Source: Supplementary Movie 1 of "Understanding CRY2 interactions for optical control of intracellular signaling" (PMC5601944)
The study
CRY2 is a plant (Arabidopsis) photoreceptor that, under blue light, can bind its partner CIB1 and can also bind other CRY2 molecules. Both interactions are used as optogenetic tools. The authors mutate charged residues of CRY2 and test each interaction in living cells.

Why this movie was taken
It tests three lysines near the CRY2 N-terminus. Live COS7 cells express CIB1-GFP-Sec61, which anchors CIB1 on the ER membrane facing the cytosol (GFP is not displayed here), plus CRY2 tagged with mCherry (red: where CRY2 is). Three panels, left to right: wt (unmutated CRY2, residues 1-498); Δ2-6 (residues 2-6 deleted); neutral2-6 (the charged residues there replaced by neutral ones). Epifluorescence, 100x objective. Blue light: 200 ms pulses every 2 s for 100 s. The printed clock runs from 0 s (before light) to 96 s in the last frame supplied; 21 frames. No scale bar is visible.

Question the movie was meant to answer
How does the distribution of each CRY2 version change, if at all, during blue light in cells with ER-anchored CIB1, and do the three versions differ?

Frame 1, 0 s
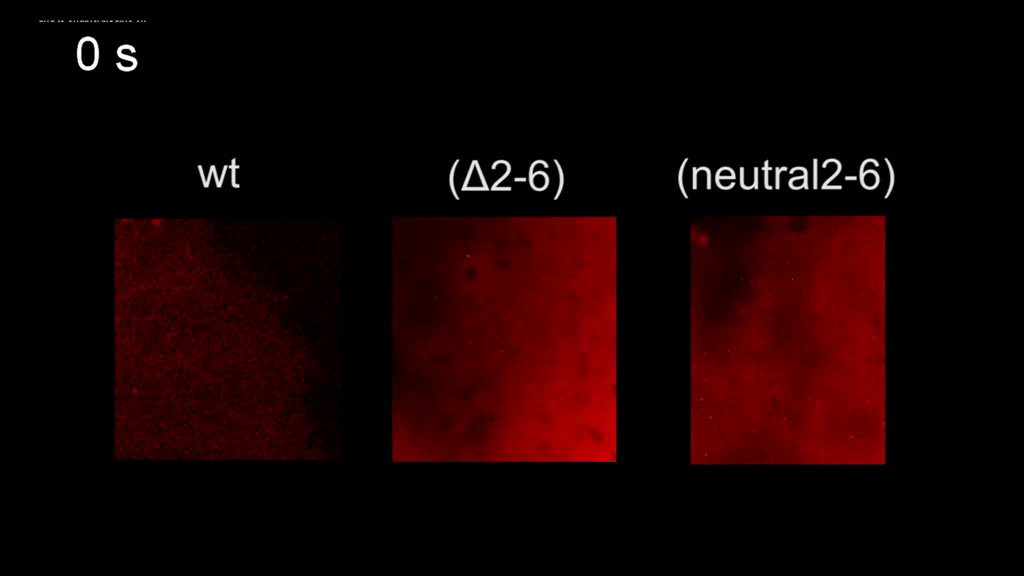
CRY2 is a flavin-binding photoreceptor. Blue light absorbed by its FAD shifts the protein into an active state that, in other work, binds CIB1 within seconds and relaxes over minutes in the dark, so pulses every 2 s should keep much of the pool active. Here CIB1 is fixed to the cytosolic face of the ER through Sec61, while CRY2-mCherry is free to diffuse. Binding should therefore move CRY2 out of the cytosol and onto the ER, revealing the shape of that network; CRY2 binding to itself could instead gather it into clusters. The experiment asks whether the charged residues at positions 2-6, including three lysines, are needed for CIB1 capture.

Before light, all three versions look mainly diffuse, with no ER network traced by mCherry, which suggests little dark binding to CIB1. Wild-type CRY2 fills its cell up to the edge as a dim haze whose fine grain is probably noise. Both mutants give smooth signal, with broad gradients that probably follow cell thickness, and small dark spots in the Δ2-6 cell may be organelles that exclude CRY2. The isolated bright specks, clearest with neutral2-6, cannot be called clusters from one frame. The mutants' stronger signal may reflect expression or display scaling, so each cell is best compared with its own starting state.

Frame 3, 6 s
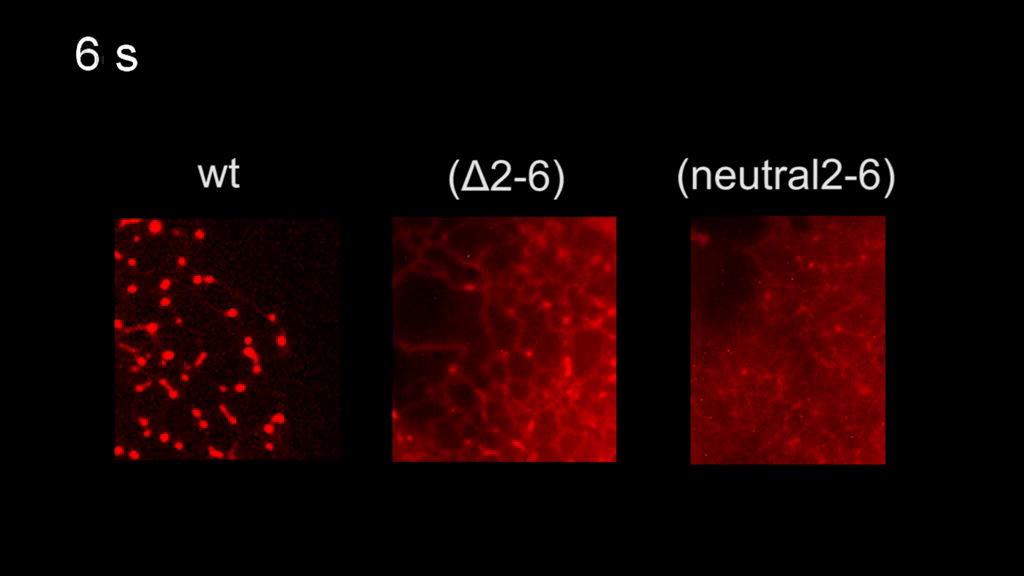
Within 6 s of the light starting, all three CRY2 versions leave their diffuse state, and in both mutants CRY2 now traces the ER. Δ2-6 lights up tubules and polygonal junctions, with the meshes between them dimming, so it is most likely binding CIB1 on the membrane. Neutral2-6 shows a fainter network over a strong haze, suggesting weaker or less complete capture, although expression level and out-of-focus light could add to that haze. Residues 2-6 are therefore not absolutely required for recruitment.

Wild-type CRY2 has already gathered into bright puncta and short rods, while the haze between them falls to about half. Faint threads join some clusters, so many probably sit on ER tubules, where CRY2 self-association could crosslink membrane-bound CIB1 into patches. Purely cytosolic clusters are unlikely, because in the same study wild-type CRY2 without ER-anchored CIB1 stays diffuse through 500 s of pulses. Another wild-type cell from the study traces the ER at 2 s and shows puncta by 4 s, so here a network stage probably passed unseen between 0 and 6 s. The mutants' brighter spots could be ER junctions or small clusters. The pinpoint specks noted earlier stay put and unchanged, so they are probably not CRY2 clusters.

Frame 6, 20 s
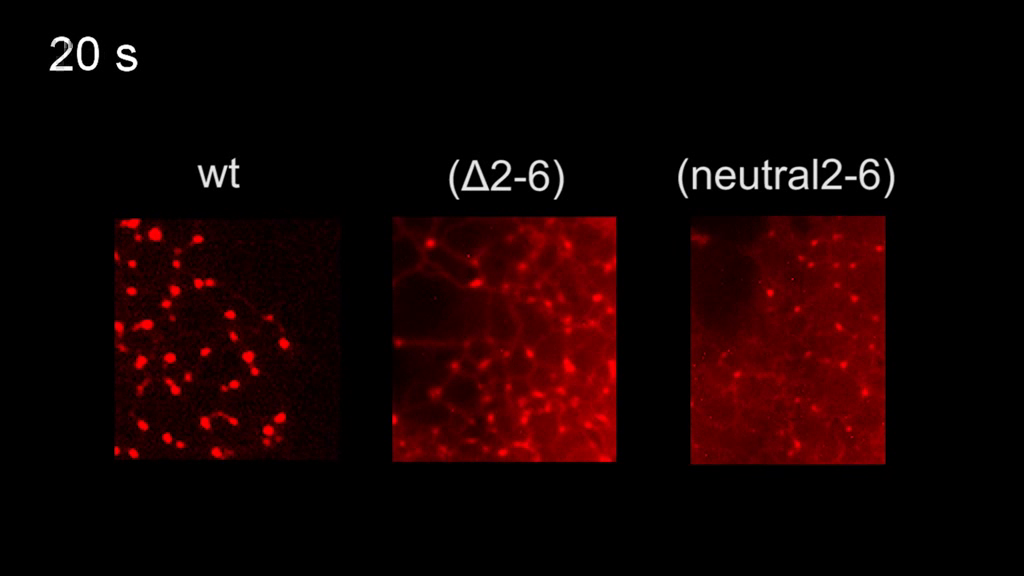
In both mutants, CRY2 is now condensing out of the ER network into clusters, a step wild type had largely completed by 6 s. The Δ2-6 tubules and polygons fade while bright foci multiply and brighten along them like beads. This suggests that CIB1-bound CRY2 slides along the membrane until CRY2-CRY2 contacts trap it, draining the tubules between. The mutants' brighter spots at 6 s were therefore probably early clusters more than ER junctions.

Neutral2-6 follows the same course with fewer, smaller foci. Its faint network mostly dissolves, yet the spots sharpen, so focus loss is unlikely to explain it. The persisting haze still fits incomplete capture by CIB1, though excess CRY2 over CIB1 could do the same.

Wild-type clusters mostly hold their places while several rods shorten and round up. A thin arch now links two patches that were separate until 10 s, probably along a CRY2-coated stretch of tubule that moved between them. The haze has not fallen further since 6 s, so net recruitment has already levelled off. What remains may be unbound or inactive CRY2, or out-of-focus light.

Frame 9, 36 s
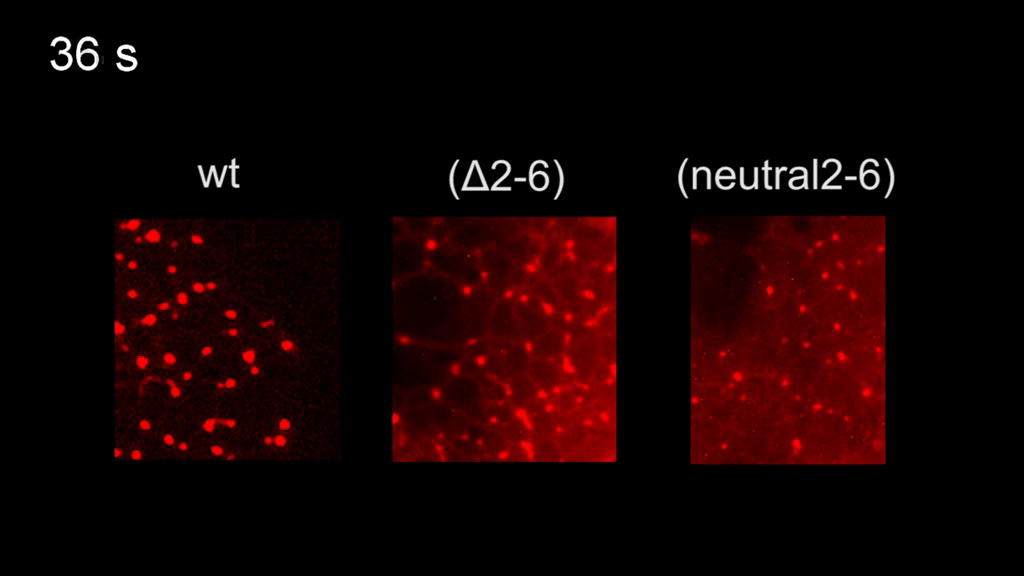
The fast phase is over in wild type, while both mutants are still feeding CRY2 into foci, and clusters now move with what is probably a living ER. In wild type, the clusters persist with little growth and the haze between them holds at about half its starting level, so capture and release have probably come into balance. The clusters shift only slightly relative to each other, and several line up like beads, probably on one tubule. The bridge between one pair straightens without breaking, while two neighbouring short rods become joined by a thin arch. Together these make ER attachment more likely for many clusters, although large free clusters would also move slowly.

In Δ2-6, tubules bend and the polygons at the thin edge rearrange, with foci along them still gaining signal. The tubules remain faintly labelled, so CRY2 has not drained completely into clusters. Neutral2-6 foci also become more distinct and brighter, but still hold only a few per cent of its signal, and its haze barely falls. The mutants therefore still keep most of their CRY2 outside resolvable clusters, though unequal expression could contribute.

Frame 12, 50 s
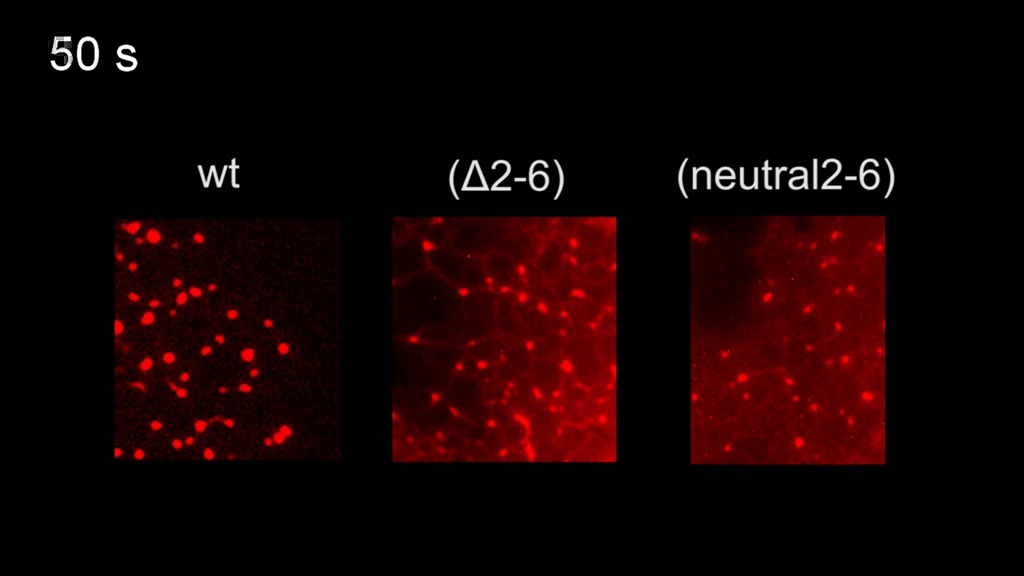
The system has shifted from recruiting CRY2 to remodelling what it has already gathered. In wild type, individual clusters change partners while the residual haze around them stays level. The thin arch joining two rods breaks within a few seconds and its remnants shorten. Another bridge instead bows upward as its end clusters move slightly apart, and the short rod near the cell's edge rounds into a spot. One cluster travels to a new neighbour and another joins the beaded row, while two lower ones come into contact, though fusion is not resolved. Probably ER movement carries the clusters, while CRY2-CRY2 contacts pull thin, CRY2-coated stretches into compact spots.

In Δ2-6, ER tubules at the thin edge rearrange into new long strands carrying foci, and small foci appear between the larger ones, so network and clusters still coexist. Neutral2-6 foci mostly shift, and their share of the signal hardly changes, so clustering has slowed. Its haze dims slowly along with the whole signal of the field, so bleaching may account for much of that fall and it cannot be read simply as capture.

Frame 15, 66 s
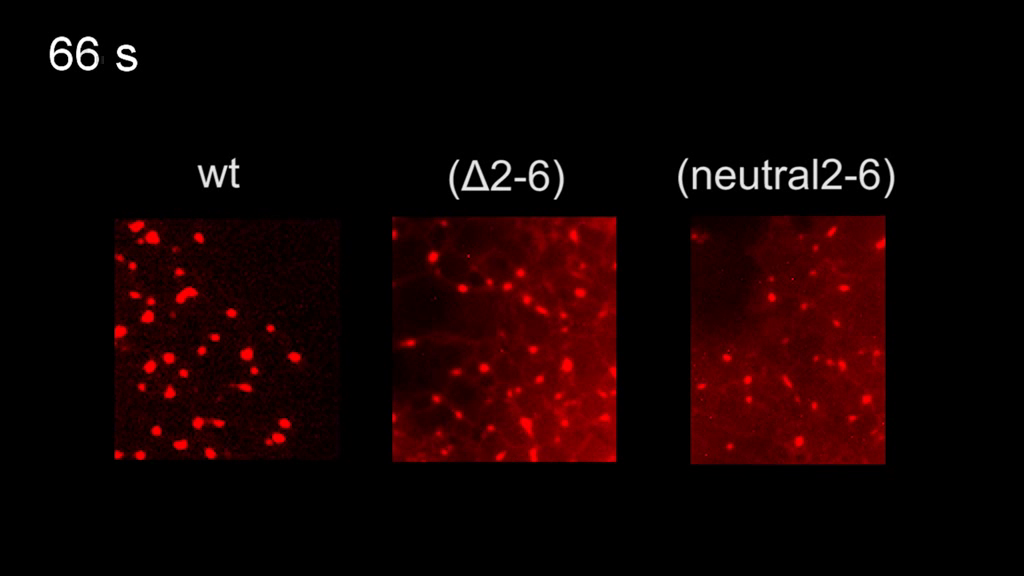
Wild-type CRY2 is now coarsening: clusters merge and the thin stretches between them are reeled in, while the residual haze stays level, so no new recruitment shows. Three neighbours in the beaded row join stepwise, the smallest meeting the middle one before both merge with the third into a curved rod. A second pair, farther from the cell's edge near the bottom, closes its gap and becomes one oval patch. A small cluster lower down draws out into a thread that retracts into its larger neighbour, as a deformable patch on a tubule might. The bowed bridge shortens and its end clusters draw together, and two tailed patches round up. CRY2-CRY2 contacts probably drive this as ER motion brings patches together. Contact alone is not fusion, though: the touching group near the bottom edge partly separates again.

Δ2-6 follows the same path later. Strands at its thin edge fade, the crowd of fine foci thins, and a bright strand between two patches empties as the patches compact, suggesting further draining into fewer foci. Neutral2-6 foci mainly shift, with a few faint additions, and one pair joins into a short rod over the persistent haze.

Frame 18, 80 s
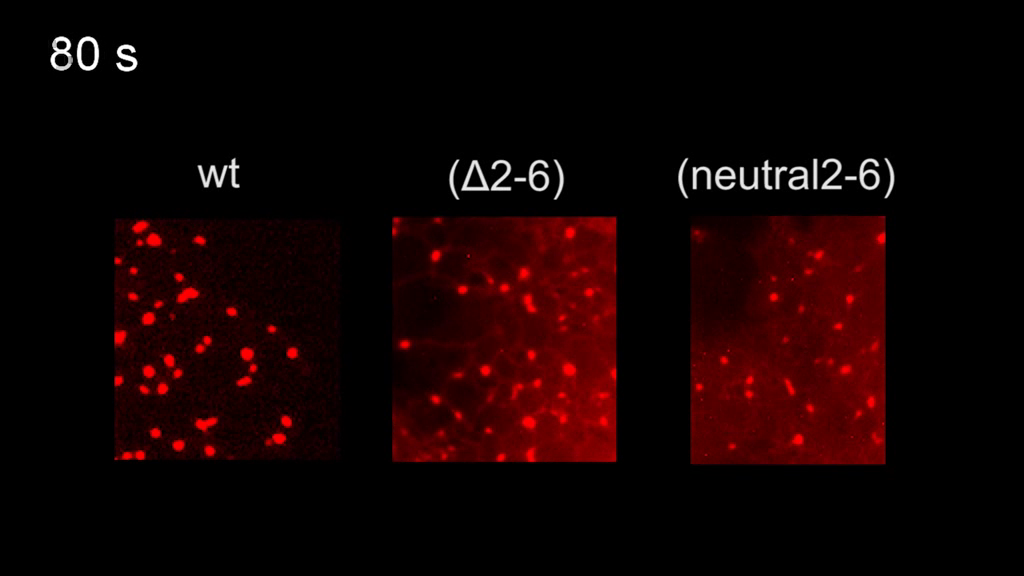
Wild-type CRY2 keeps coarsening through local encounters, while its residual haze stays level and no clear new clusters form. The bridged pair near the bottom closes its gap and joins into a V, and the tailed patch beside the cell's edge draws in its tail. Elsewhere two small clusters slide into contact and others close up, though fusion is unresolved. The curved rod made by the earlier three-way merger still has not rounded after another 14 s. CRY2-CRY2 contacts therefore probably join patches faster than the joined material can relax, either because it is gel-like or because the ER tubule beneath holds its shape.

In Δ2-6, two neighbouring foci join into a short rod, and the long strand at the thin edge fades as its end focus rounds up, continuing the drainage of tubules. Faint network remains. Neutral2-6 foci move and one pair draws together, so its clusters are mobile too. They also hold a slightly larger share of the signal, so slow capture or coalescence continues beneath the persistent haze.

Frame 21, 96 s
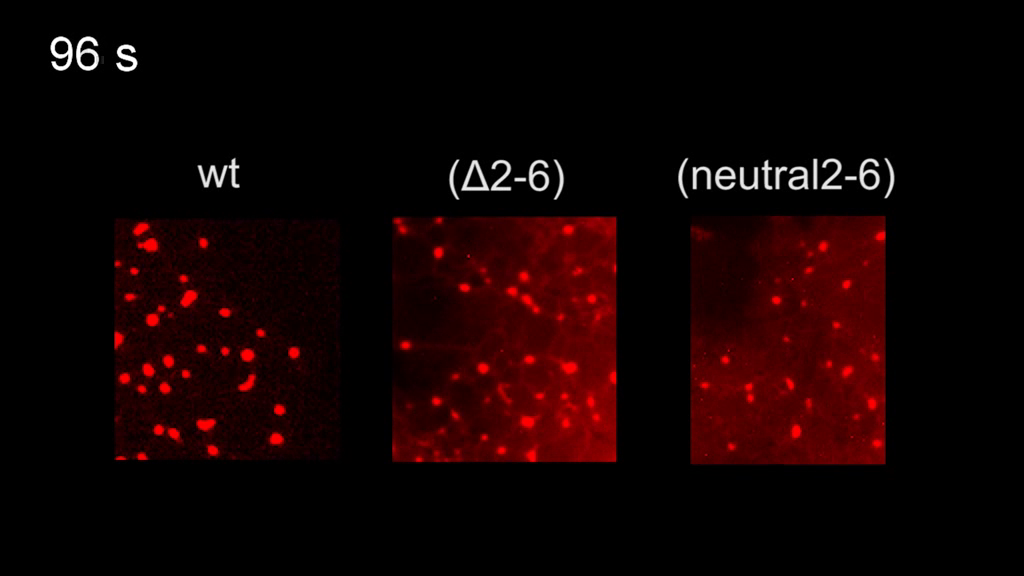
Wild-type CRY2 is still coarsening at the end of the light series, but its contacts remain a mix of true joining and brief touching. Near the cell's edge, a small cluster and a short rod join into a comma, and the lower cluster there takes in its small neighbour. In contrast, the pair that slid together in mid-cell touches, then separates, and one member moves toward a larger cluster, probably carried by its ER tubule. The three-way merger has shortened by about a seventh since 80 s while hardly widening, and the V is filling in. Joined material can therefore relax slowly, so a fully rigid gel looks less likely.

In Δ2-6, foci draw into a beaded line while faint tubules persist. Neutral2-6 foci shift and one elongated focus shortens, but much of its haze remains.

By 96 s all three versions have clustered, with wild type fastest and most complete. In the same study, none of the three clusters visibly without CIB1 even after 500 s, so clustering here depends on capture at the ER. Weaker CIB1 binding without the charged residues 2-6 is therefore the simplest explanation for the mutants' slower, less complete response. Unmatched expression and one cell each limit that conclusion.

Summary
Blue light activates CRY2, which can then bind CIB1 held on the cytosolic face of the ER and also bind other CRY2. At 0 s all three versions are mainly diffuse. By 6 s wild-type CRY2 has gathered into puncta and short rods and the haze between them has halved, while both mutants trace ER tubules, more clearly in Δ2-6 than in neutral2-6. By 20 s mutant CRY2 is also collecting into foci as the network fades, probably because membrane-bound CRY2 diffuses until CRY2-CRY2 contacts trap it. Mutant foci still gain signal to about 36 s, then grow slowly. Between 50 and 96 s wild-type clusters merge, retract thin bridges and sometimes only touch and part, probably carried by moving ER. Δ2-6 loses fine foci and tubule signal, but faint network remains. Neutral2-6 haze dims by about a fifth, not much faster than its whole signal, so bleaching may explain much of that. By 96 s wild type has fewer, larger clusters, and its haze has stayed level since 6 s.

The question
Largely answered for distribution, less so for mechanism. All three versions redistribute (0 versus 6 and 20 s), and their responses differ. Wild type clusters fastest and moves the largest share into clusters; Δ2-6 shows ER first, then foci on residual network; neutral2-6 forms fewer foci and keeps most haze (20, 50, 96 s). The mutants' ER pattern shows they probably still bind CIB1. In the same study's cells without CIB1, none of the three clusters visibly in 500 s, while a strongly clustering mutant (E490G) does. Clustering here therefore depends on ER capture, and weaker CIB1 binding by the mutants is the simplest reading; the study's supplement likewise states that both dimerize with ER-bound CIB1 much less than wild type. A direct effect on self-association is not excluded. One cell per version, unequal mCherry signal (the grainier wild-type image may mean less CRY2 per CIB1), hidden CIB1 levels and out-of-focus light limit what this movie alone can prove.

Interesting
First, mutant clusters appear along tubules as the tubules fade (6-20 s), suggesting that ER membrane concentrates CRY2 and promotes self-association. Other work also reports that membrane localization raises local CRY2 concentration and promotes clustering (PMC5482817). Other wild-type cells of the study pass from ER network at 2 s to puncta at 4 s, so wild type probably takes the same route faster. I am confident of the sequence and fairly confident of the cause. Test: image CIB1-GFP alongside CRY2, match expression, and add a mutation that blocks CRY2 self-association.

Second, the wild-type three-way merger is a curved rod at 66 s and by 96 s is about a sixth shorter but hardly wider. The assemblies may be viscous or gel-like, or shaped by the ER beneath. The slow relaxation is fairly clear; its cause is uncertain. Test: photobleach part of a cluster and follow recovery with an independent ER marker.

Third, wild-type bridges shorten or break while Δ2-6 tubules lose signal. CRY2 may drain from intact tubules, or clusters may pull and remodel ER. I favour drainage, with low confidence. Test: track a luminal ER marker through illumination and dark recovery.

